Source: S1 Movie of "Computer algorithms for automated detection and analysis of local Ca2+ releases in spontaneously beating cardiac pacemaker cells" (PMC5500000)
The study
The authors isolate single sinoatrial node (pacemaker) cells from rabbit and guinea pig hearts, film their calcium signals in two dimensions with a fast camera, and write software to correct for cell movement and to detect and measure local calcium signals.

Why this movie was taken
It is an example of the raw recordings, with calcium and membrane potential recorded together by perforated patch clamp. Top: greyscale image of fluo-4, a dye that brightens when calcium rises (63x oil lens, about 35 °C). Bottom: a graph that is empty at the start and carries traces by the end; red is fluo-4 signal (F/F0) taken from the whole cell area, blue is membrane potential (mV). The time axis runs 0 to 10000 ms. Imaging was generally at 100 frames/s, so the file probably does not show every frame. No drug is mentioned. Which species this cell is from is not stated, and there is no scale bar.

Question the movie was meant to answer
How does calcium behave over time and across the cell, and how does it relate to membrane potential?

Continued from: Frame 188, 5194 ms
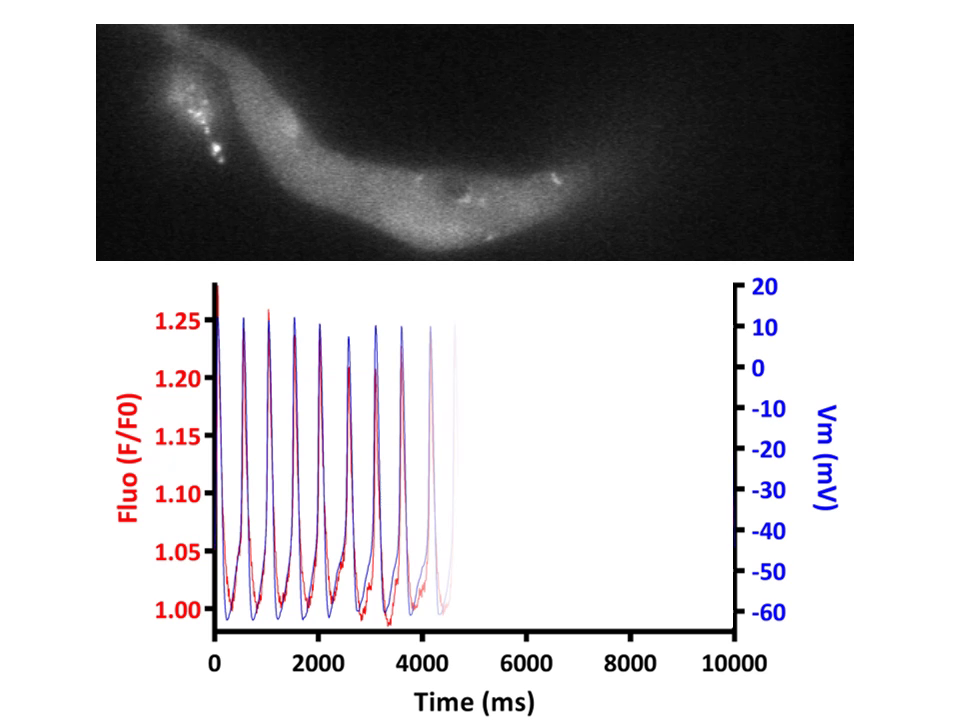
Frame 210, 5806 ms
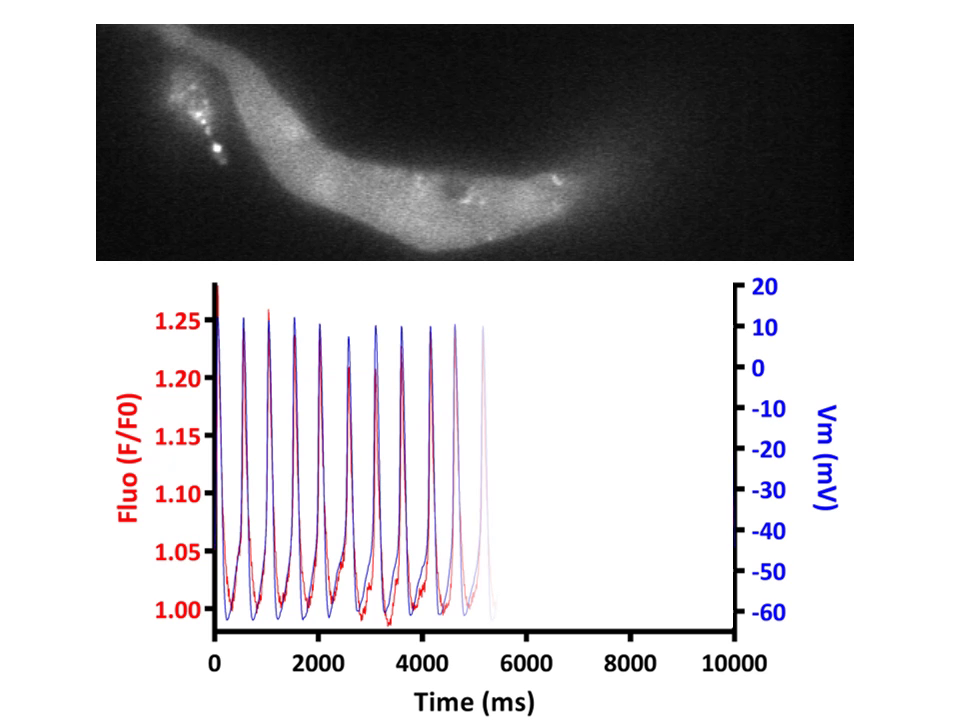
The cell fires, clears that transient and builds toward the next beat through local releases in sequence. A patch in the arm lags the flash, staying bright about 100 ms after the peak. Fluo-4 then falls to a dim minimum, and about 330 ms after the flash a strong streak lights up along the upper edge of the bend, far outshining the granule beside it. It fades within two images. The area left of the dark patch follows about 130 ms later, with a spot at the bend, as calcium climbs along the whole cell.

By the current frame several diffuse areas stand out: left of the dark patch, toward the taper, and low in the arm below the bend. Several sites releasing together could drive more exchanger current than one, but some of these may belong to the onset of the triggered transient.

The point left of the dark patch persists through diastole, but the area around it broadens now, so a fixed granule probably sits within or beside a real release site. The belly again dims later than the arm.

The graph, still ahead of the image, shows the next upstroke near 5170 ms. Intervals have gone from about 560 to 460 to 560 ms, so timing varies while action potentials stay near +10 mV.

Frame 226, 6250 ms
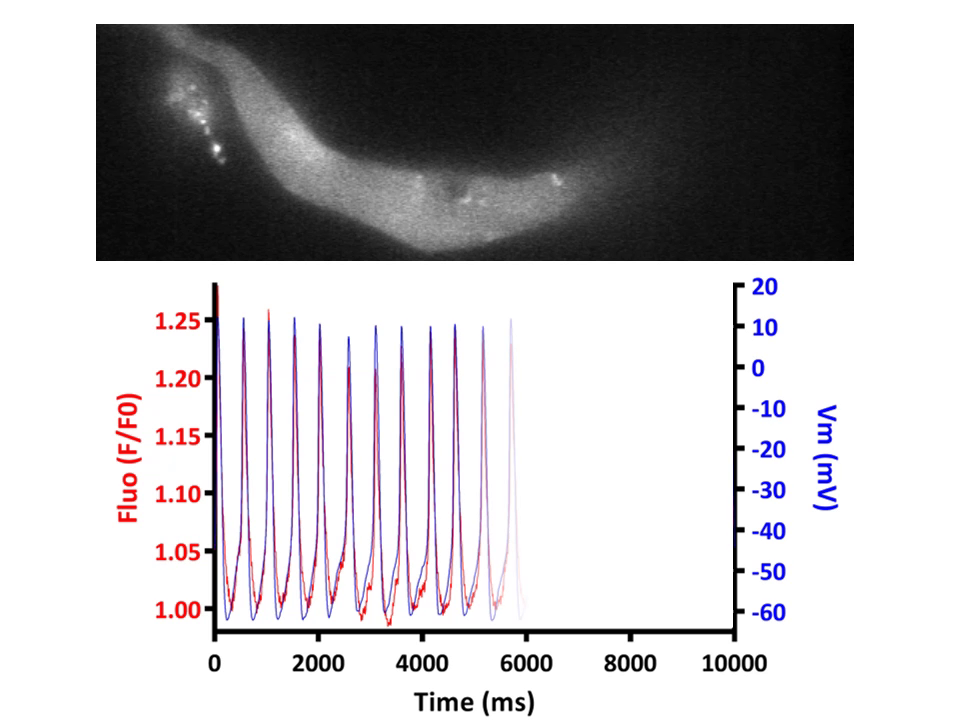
The cell completes another cycle, and as calcium recovers it releases at several sites before a broad rise at the upper edge of the bend. Fluo-4 falls to a dim minimum along the whole in-focus length as calcium is cleared. About 300 ms after the flash the taper side of the dark patch brightens, then a diffuse area left of the dark patch, each fading as the next appears. A spot at the bend follows. By the current frame a broad zone around the bend granule clearly outshines a cytoplasm that is itself rising.

This glow is much wider than the granule and covers the place that streaked in the last cycle. It is probably the same release site, with neighbouring ryanodine receptor clusters opening together. It comes so late that it may merge with the uneven onset of the triggered transient.

The order of sites changes from cycle to cycle: the bend led last time and comes last now. That is what partly independent clusters would do.

On the graph, still ahead of the image, the next beat comes near 5700 ms, about 520 ms after the last, and reaches about +12 mV with fluo-4 near 1.23.

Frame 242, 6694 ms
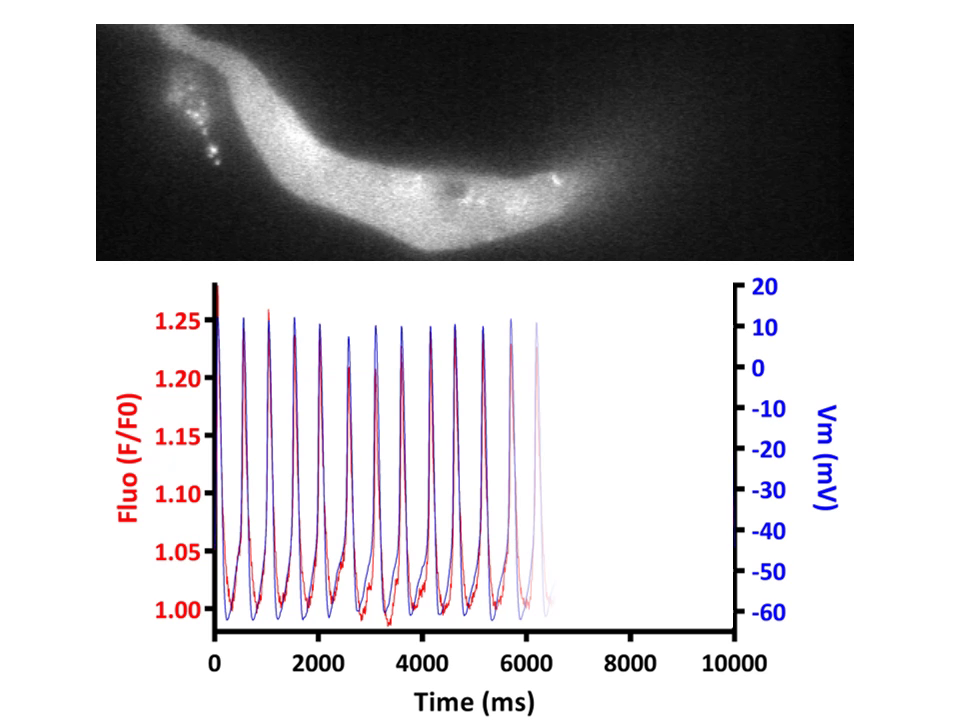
The cell fires, and while that calcium is being cleared it makes its clearest local release so far. About 30 ms after the cell-wide peak a strong patch lights up at the lower margin on the taper side of the belly. Over the next 100 ms it broadens, shifts through the belly toward the arm, then sinks into a faint lower-belly glow as the cytoplasm dims. That is probably a short-lived wavelet, with calcium from one ryanodine receptor cluster recruiting neighbours. A fixed granule or thickness would not move like this.

This release is late in the beat, not diastolic, and may involve receptors the beat left unfired. In rabbit cells some releases likewise start on the falling limb of the transient (PMC3695077).

Late in the following diastole small spots appear at the bend and along the upper edge on either side of the dark patch. The area left of the dark patch and then the taper side brighten strongly, and the cell flashes along its whole in-focus length. The late belly release and these pre-beat releases use different regions. On the graph, still ahead, another beat comes near 6200 ms, an interval of about 500 ms.

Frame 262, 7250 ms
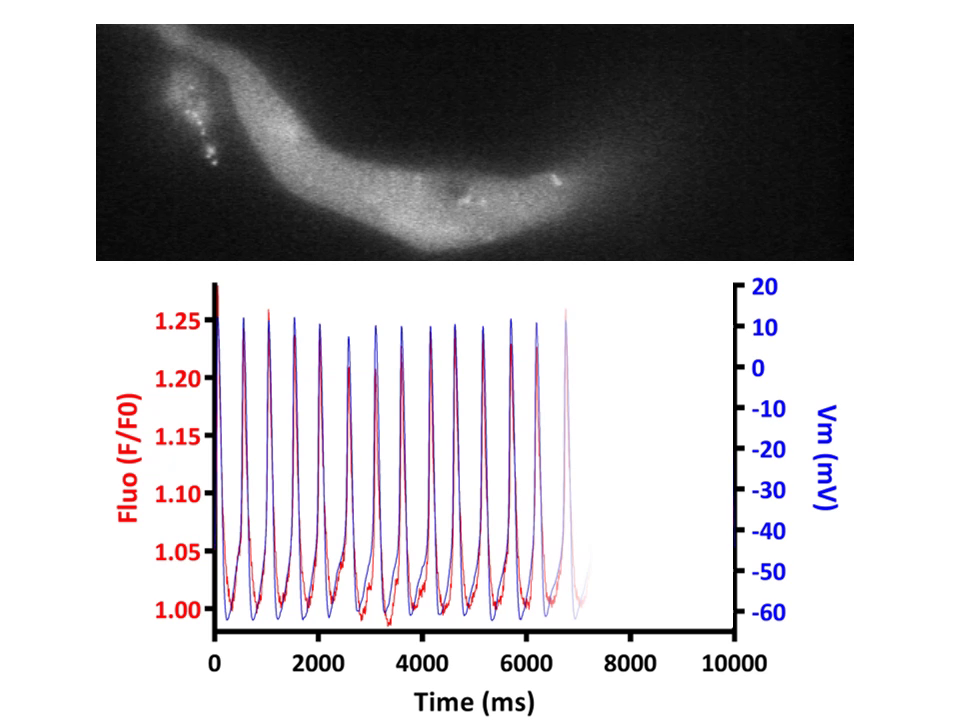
The cell clears its calcium, then in late diastole releases it locally at one site after another before the next cell-wide transient. Fluo-4 is near its minimum when the area left of the dark patch brightens. A streak then flares along the upper edge of the bend and fades, the arm just below it brightens, and small spots follow below the dark patch and on the lower edge as the cytoplasm rises. The last come about 30 ms before the flash, so they may be the transient's uneven onset, or granules brightening with the cell.

The bend flare comes roughly 100 ms before the flash, at the same place as in earlier cycles, so ryanodine receptors there do seem to open before the beat. Its neighbour in the arm could have been recruited by it, but the jump from the dark-patch area to the bend crosses dim cytoplasm. That looks more like separate clusters than one travelling wave.

The graph, still ahead of the image, adds a beat near 6750 ms after about 560 ms, with fluo-4 near 1.26 overtopping the voltage trace. Longer store refilling could explain that peak, but the similarly delayed 2580 ms beat was small, so interval alone does not set it.

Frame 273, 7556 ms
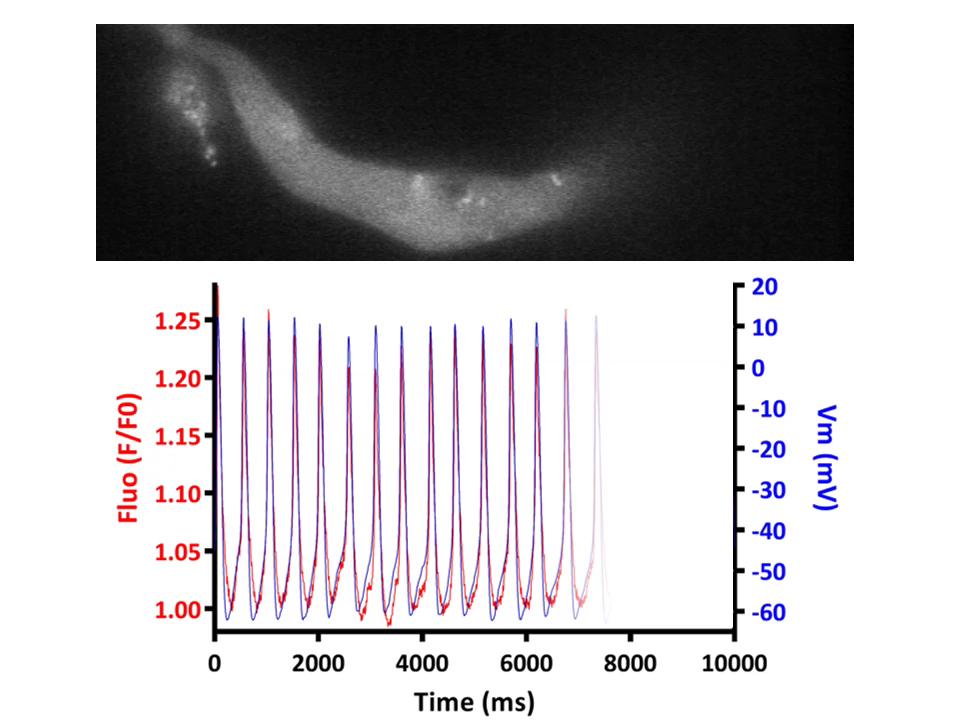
The cell clears its calcium and enters a diastole in which separate regions release locally in turn. While fluo-4 is still falling, the belly below the dark patch brightens briefly, as it has late in earlier beats. After the cell has dimmed along its whole in-focus length, a streak brightens at the upper edge of the bend. It gives way within about 70 ms to a compact bright spot a little further along that edge, toward the arm's narrow end, with a weaker one on the arm's lower edge. By the current frame the bend has faded and the area left of the dark patch is brightest, while most cytoplasm is still dim.

The bend flare recurs where one preceded the last flash, so a refilled store probably reopens ryanodine receptors there, and the step along the edge may be one cluster recruiting the next. Last cycle the area left of the dark patch led; now the bend does. No front crosses between those two regions, favouring independent clusters. The next flash is not yet visible, so their lead is unmeasured.

The graph, still ahead, adds a beat near 7330 ms, about 580 ms after the last and the longest interval yet, still peaking near +12 mV.

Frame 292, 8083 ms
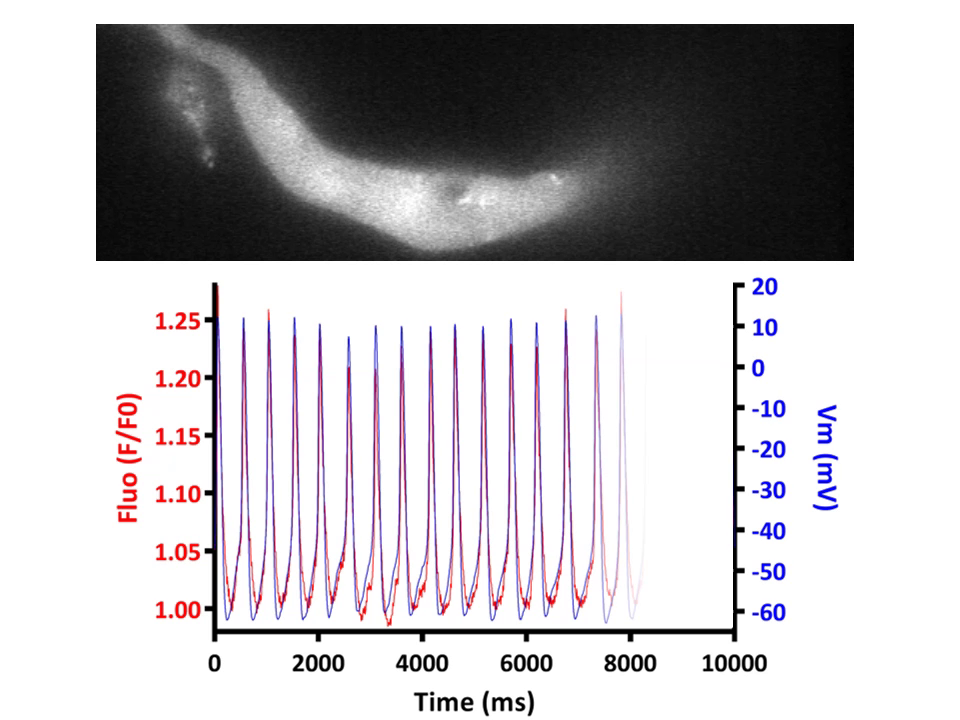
The cell turns the local releases of late diastole into a full beat, clears that calcium and fires again. The cell-wide rise begins about 100 ms after the area left of the dark patch brightened and peaks about 260 ms after the first bend streak, so those releases do lead a beat.

About 30 ms after the peak a strong patch lights up below the dark patch, broadens, and leaves the lower belly glowing as the rest dims. It repeats the late belly release seen two beats earlier, so ryanodine receptors there probably fire late in some beats.

In the next diastole the taper side of the dark patch brightens, then a strong streak flares at the upper edge of the bend while the rest of the cytoplasm is only starting to rise. The whole cell flashes about 70 ms later.

On the graph the beat with the belly release is the one near 7330 ms, after about 580 ms, with fluo-4 near 1.24. The current flash is the one near 7830 ms, with the highest fluo-4 peak since the opening (about 1.27) after only about 500 ms. Neither longer refilling nor the belly release of the earlier beat therefore explains the larger peak. Another upstroke starts near 8300 ms.

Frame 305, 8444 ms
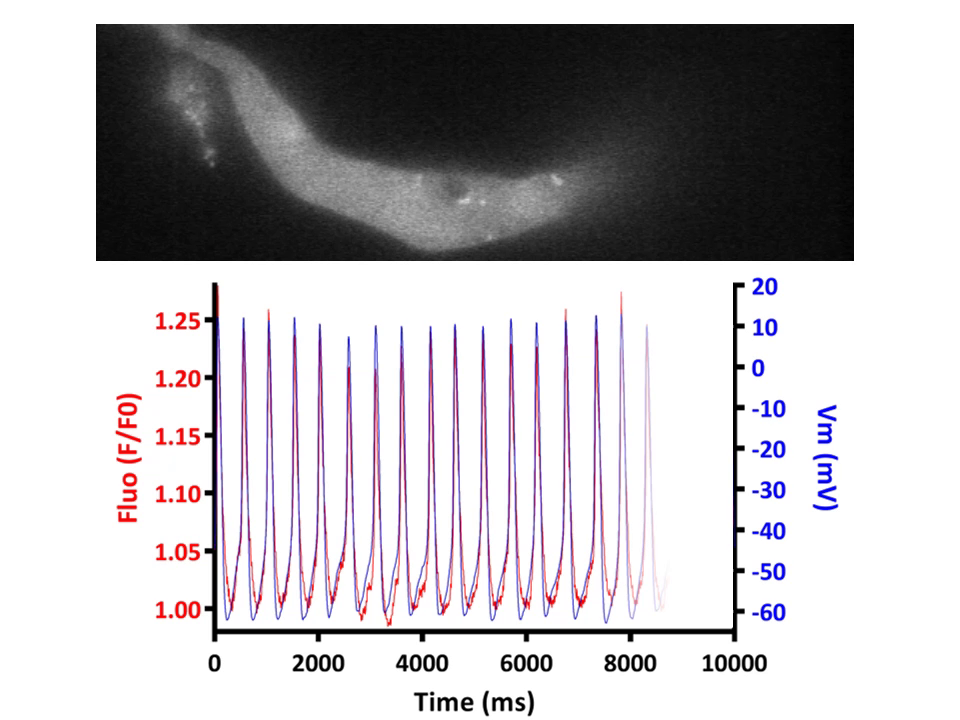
The cell clears the last beat's calcium, then builds toward the next through local releases in sequence. Fluo-4 falls quickly, then more slowly to a dim minimum. The lower belly again dims last although no strong belly patch followed this beat, so slower movement of calcium out of that broad region probably explains much of its lag. A faint rise near the dark patch comes first in diastole, then a strong streak flares along the upper edge of the bend about 300 ms after the flash. By the next sample it has shrunk back toward the granule, and the area left of the dark patch then brightens. By the current frame calcium is rising along the whole in-focus length, with a diffuse brighter area toward the taper.

The bend led the area left of the dark patch strongly in an earlier cycle too, but the order has also been reversed, so neither site is a fixed leader. The stretch between them stays dim, which still favours separate clusters over a travelling wave. The broad rise probably combines many small releases with the first triggered calcium entry, but sampling cannot separate them.

The likely matching graph beat peaks near 8310 ms at about +10 mV, roughly 480 ms after the last, so the rhythm holds at its shorter interval.

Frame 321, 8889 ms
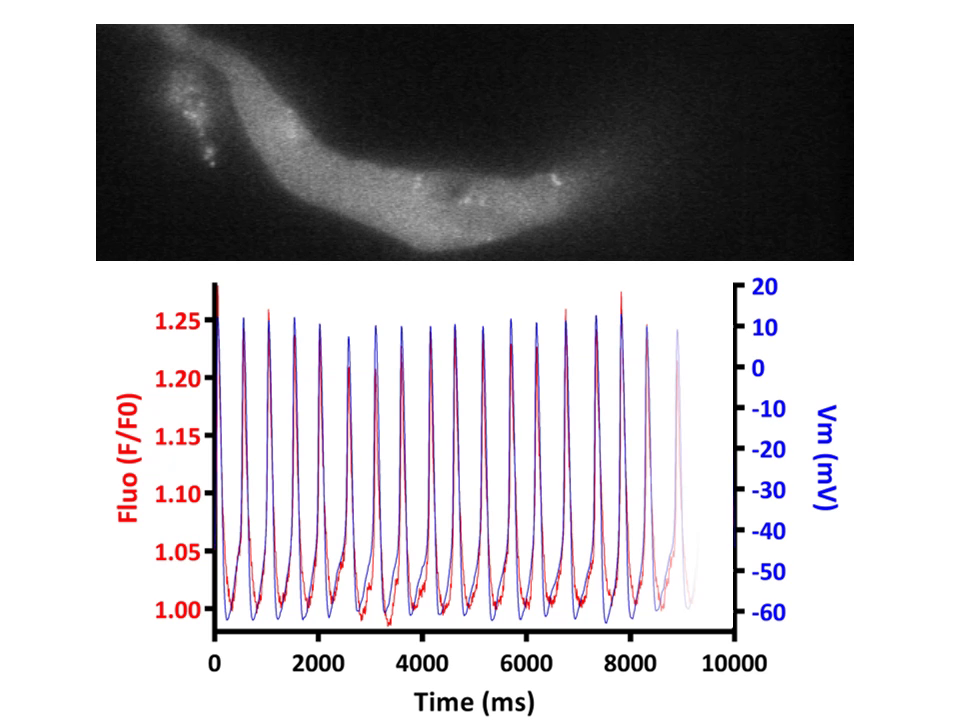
The cell converts the broad rise of the last note into a full beat, clears that calcium and begins another late-diastolic climb, again with a strong flare at the bend. Fluo-4 jumps along the whole in-focus length, margins first, then falls quickly and more slowly to a dim minimum. During the fall a small patch lights up on the taper side of the belly, about 100 ms after the peak, and the lower belly again dims last.

Near the minimum the area left of the dark patch brightens. One image later, about 360 ms after the flash, a bright streak flares along the upper edge of the bend. The streak fades almost at once, the arm below it brightens weakly, and by the current frame the whole cytoplasm is rising. The dark-patch area leads this time, so the order of sites still varies while the sites themselves recur.

The graph, still ahead, adds a beat near 8900 ms after about 600 ms, the longest interval yet, peaking near +9 mV with fluo-4 near 1.21. This slow beat follows a diastole with strong bend release, so weak local release is not an evident reason for the delay; slower membrane depolarization or less overlap between sites could be.

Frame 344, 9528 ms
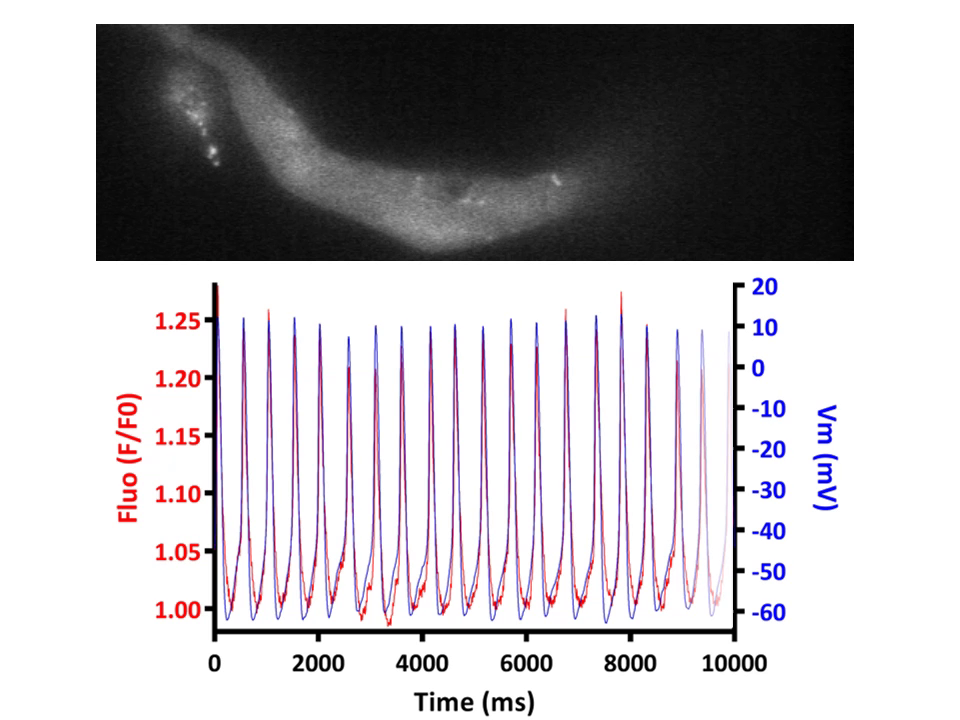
The cell fires its delayed beat, clears the calcium and repeats its local releases before firing again. The flash reaches the whole in-focus length, strongest on the taper side of the dark patch, and fluo-4 then falls to its minimum. There the upper edge of the bend flares for two images while most cytoplasm is dim. As it fades, a broad zone left of the dark patch and another on its taper side brighten, and the whole cell flashes about 130 ms after the first bend flare. The handover, again with no resolved front between the sites, fits separate ryanodine receptor clusters reopening, although the later ones may include the transient's uneven onset. Clearance again leaves the belly dimming last, and a small patch in the arm lights up early in the new diastole.

The second flash matches the graph beat near 9380 ms, about 480 ms after the last. The preceding 600 ms cycle also contained a strong bend flare, so the presence of that flare does not set the interval. Its fluo-4 peak is only about 1.21, so strong local release does not guarantee a larger transient.

With another upstroke near 9900 ms, the cell averages about 515 ms per beat.

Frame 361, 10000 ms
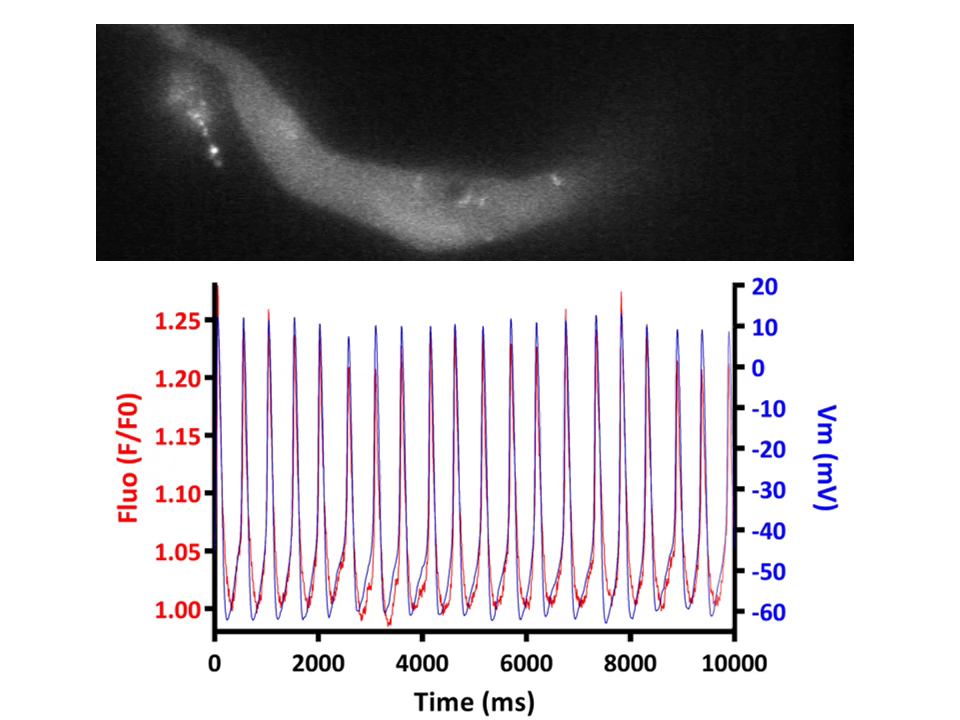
The cell makes its clearest multi-site diastolic release, then fires its last visible beat. With fluo-4 at its minimum, a streak flares at the upper edge of the bend. By the next image it has moved a little along that edge, and a patch at the lower taper-side margin of the dark area flares with it. Within about 70 ms both have faded, and the area left of the dark patch and a spot on the arm's lower edge are bright as calcium rises. The whole cell then flashes, about 160 ms after the first flare, and clears, with the belly still dimming last.

Simultaneous release at distant sites with dim cytoplasm between them argues against one travelling wave, although the short step along the bend could be one cluster recruiting its neighbour. Separate ryanodine receptor clusters probably recover on similar schedules. The dark-patch flare far outshines its granules, so that region releases in diastole too.

The graph ends with the beat near 9900 ms, at about +9 mV. Across this record, local releases repeatedly precede beats, as exchanger-driven depolarization would predict, but that they set its 460-600 ms intervals remains unproven.

